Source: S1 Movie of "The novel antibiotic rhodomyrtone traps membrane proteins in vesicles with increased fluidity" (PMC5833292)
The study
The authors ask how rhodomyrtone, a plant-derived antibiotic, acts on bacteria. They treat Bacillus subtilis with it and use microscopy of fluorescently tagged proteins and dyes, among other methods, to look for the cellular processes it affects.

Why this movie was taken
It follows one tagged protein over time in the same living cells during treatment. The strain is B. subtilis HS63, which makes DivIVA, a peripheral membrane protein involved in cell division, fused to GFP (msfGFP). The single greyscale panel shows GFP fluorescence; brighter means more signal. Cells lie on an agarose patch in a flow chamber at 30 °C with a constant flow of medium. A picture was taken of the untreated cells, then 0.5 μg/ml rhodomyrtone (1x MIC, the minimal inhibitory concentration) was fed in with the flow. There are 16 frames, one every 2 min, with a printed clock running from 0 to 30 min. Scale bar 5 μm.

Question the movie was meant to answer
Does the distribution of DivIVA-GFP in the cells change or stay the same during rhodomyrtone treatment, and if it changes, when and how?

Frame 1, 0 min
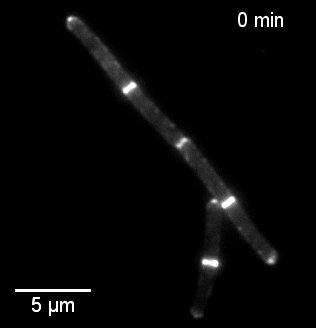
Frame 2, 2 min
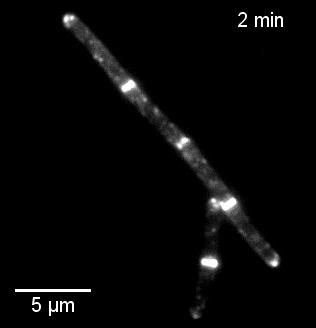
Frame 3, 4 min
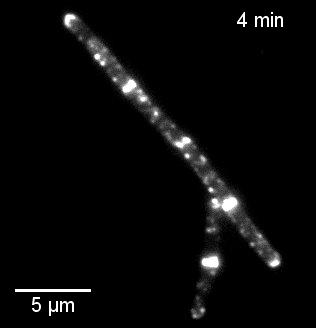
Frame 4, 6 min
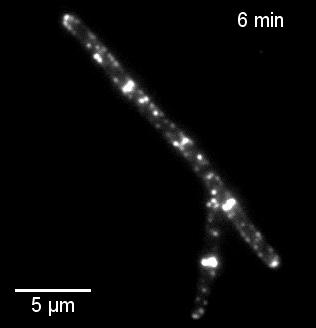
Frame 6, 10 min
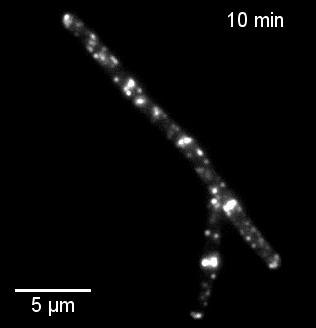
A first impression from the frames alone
DivIVA condenses from haze into dozens of wall foci within 2-6 min, without first leaving septa and poles. Seen: the haze is smooth at 0 min, grainy at 2 min, holds distinct wall foci at 4 min and is largely resolved into foci by 6 min, while every septum stays bright. Known: DivIVA self-associates and prefers strongly concave membrane. Inference: the onset is too fast to need much new protein, so a diffuse membrane or cytoplasmic pool is probably captured by many new sites. These could be curved, fluid or lipid-altered patches. It looks more like competition from new sites than simple detachment of DivIVA.

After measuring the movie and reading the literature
Division protein clumps along walls within minutes
In all six cells of one movie, a division protein spread smoothly along the cell sides gathers into small spots within two to six minutes of adding the antibiotic, while division sites stay bright but begin to change; the paper already reports this rapid relocation, and its cause is untested here.

What could not be tested comes first: there is no drug-free flow series, no second time-lapse field and no dye or potential reading in these cells, so the cause is open.

DivIVA marks septa and poles, with a weak side-wall haze before the drug. After rhodomyrtone, the haze becomes grainy by 2 min and spotted by 4-6 min. In a fixed cell-core mask fine contrast rises by 2 min in 6 of 6 cells, and summed foci go 10, 20, 27, 33. Added noise does not mimic this, nor does focus, since the 0-min frame has the sharpest unsaturated septum. A wider mask starts at 21 foci, ends at 46 at 6 min, and shows no net rise from 0 to 6 min in 2 of 6 cells, so the counts depend on the method.

'Without first leaving septa and poles' is only partly supported. At 2 min 0 of 4 septa have lost share. By 6 min 2 of 4 are at least 10% down, by 30 min 3 of 4, while S2 holds 1.10. No pole (0 of 3) is down at 6 min; one is at 0.88 by 30 min. Side-wall share moves -7 to +8% through 6 min across mask sizes. Septa are saturated and black is clipped, so hidden losses are possible, and a septal band in Fig 2B looks like two dots at 4 min.

At 2 min, graininess is stronger at mid-cell than near the ends in 4 of 4 upper cells. This favours local condensation over shedding from septa, although one cell reverses by 4 min.

Why the protein condenses is inference. The paper's model is attraction to fluid, curved membrane, and patches form with synthesis blocked, though tested with dye and not DivIVA. Several DivIVA foci in one Fig 7A field appear outside the large dye patches. Depolarisation occurs in about 3 min, and gramicidin S clusters DivIVA too. These cannot be separated here. Batch-treated cells in Fig 2A show only a few wall foci, so flow or illumination may add to the number seen.

The source paper already states that DivIVA delocalisation is visible after 2 min, and Fig 2B shows the same cells rotated. What remains is an order of events from six cells in one movie: modest, and of low interest.

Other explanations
1. Self-clustering after depolarisation, about 35%, may act with capture. FOR: depolarisation within about 3 min; gramicidin S clusters DivIVA and MinD at the periphery, and DivIVA is said to need the potential. AGAINST: tyrocidines gave more diffuse signal; depolarisation alone does not delocalise SdhA, and AtpA is not moved by potential-dissipating drugs. No DivIVA test of this here.
2. Septal shedding seeds the foci, about 8%. FOR: 2 of 4 septa >=10% down by 6 min, septal bands splitting, saturation hides losses. AGAINST: 0 of 4 septa down at 2 min; graininess starts at mid-cell in 4 of 4 upper cells. At 4 and 6 min mid-cell still leads in 3 of 4 (c3 reverses).
3. Flow, medium change or illumination, about 12%. FOR: no drug-free flow series described, DMSO control only for batch cells; batch cells in Fig 2A show fewer wall foci. AGAINST: DivIVA foci also appear in batch cells.
4. New synthesis, <5%: not tested for DivIVA; too fast by inference.
5. Focus, about 2%: blur control against it.
6. Noise or display scaling, about 2%: noise simulation against it.

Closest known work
Nearest: PMC5833292 (source, opened): same experiment and cells; reports rapid DivIVA delocalisation and proposes attraction to fluid curved domains. Left as new: only the measured order and budget in one saturated movie.
PMC6178620 (passages opened): gramicidin S causes peripheral DivIVA clusters; different drug, no order of events in the passages read.
PMC11504083 (passages opened): rhodomyrtone review, same trapping model; no DivIVA passage returned.
PMC3927310 (passages opened): untreated DivIVA-GFP recovers within minutes even with synthesis blocked; supports a mobile pool.
PMC8348161 (passages opened): C. difficile DivIVA binds cardiolipin membranes; cites concave-membrane preference of B. subtilis DivIVA.
PMC3924036 (passages opened): dispersed, spotty DivIVA when SecA fails; spots are not specific to new curved sites.
PMC10662121 (opened): no match.

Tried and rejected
Absolute brightness budgets (clipping, saturation, 61% jump in total signal). Grey-level combs to recover scaling. Fig 2B as a replicate: same cells. My first draft called the lower two cells uninformative; with a fixed core mask they rise too. My first draft said flat or edge-bright haze in two of four cells; corrected to two-edge 1 of 4, one-edge 1 of 4. Defocus at 0 min and added noise: rejected. S1 and S4 widths: saturated, not used. Search for illumination-induced clustering: nothing relevant.

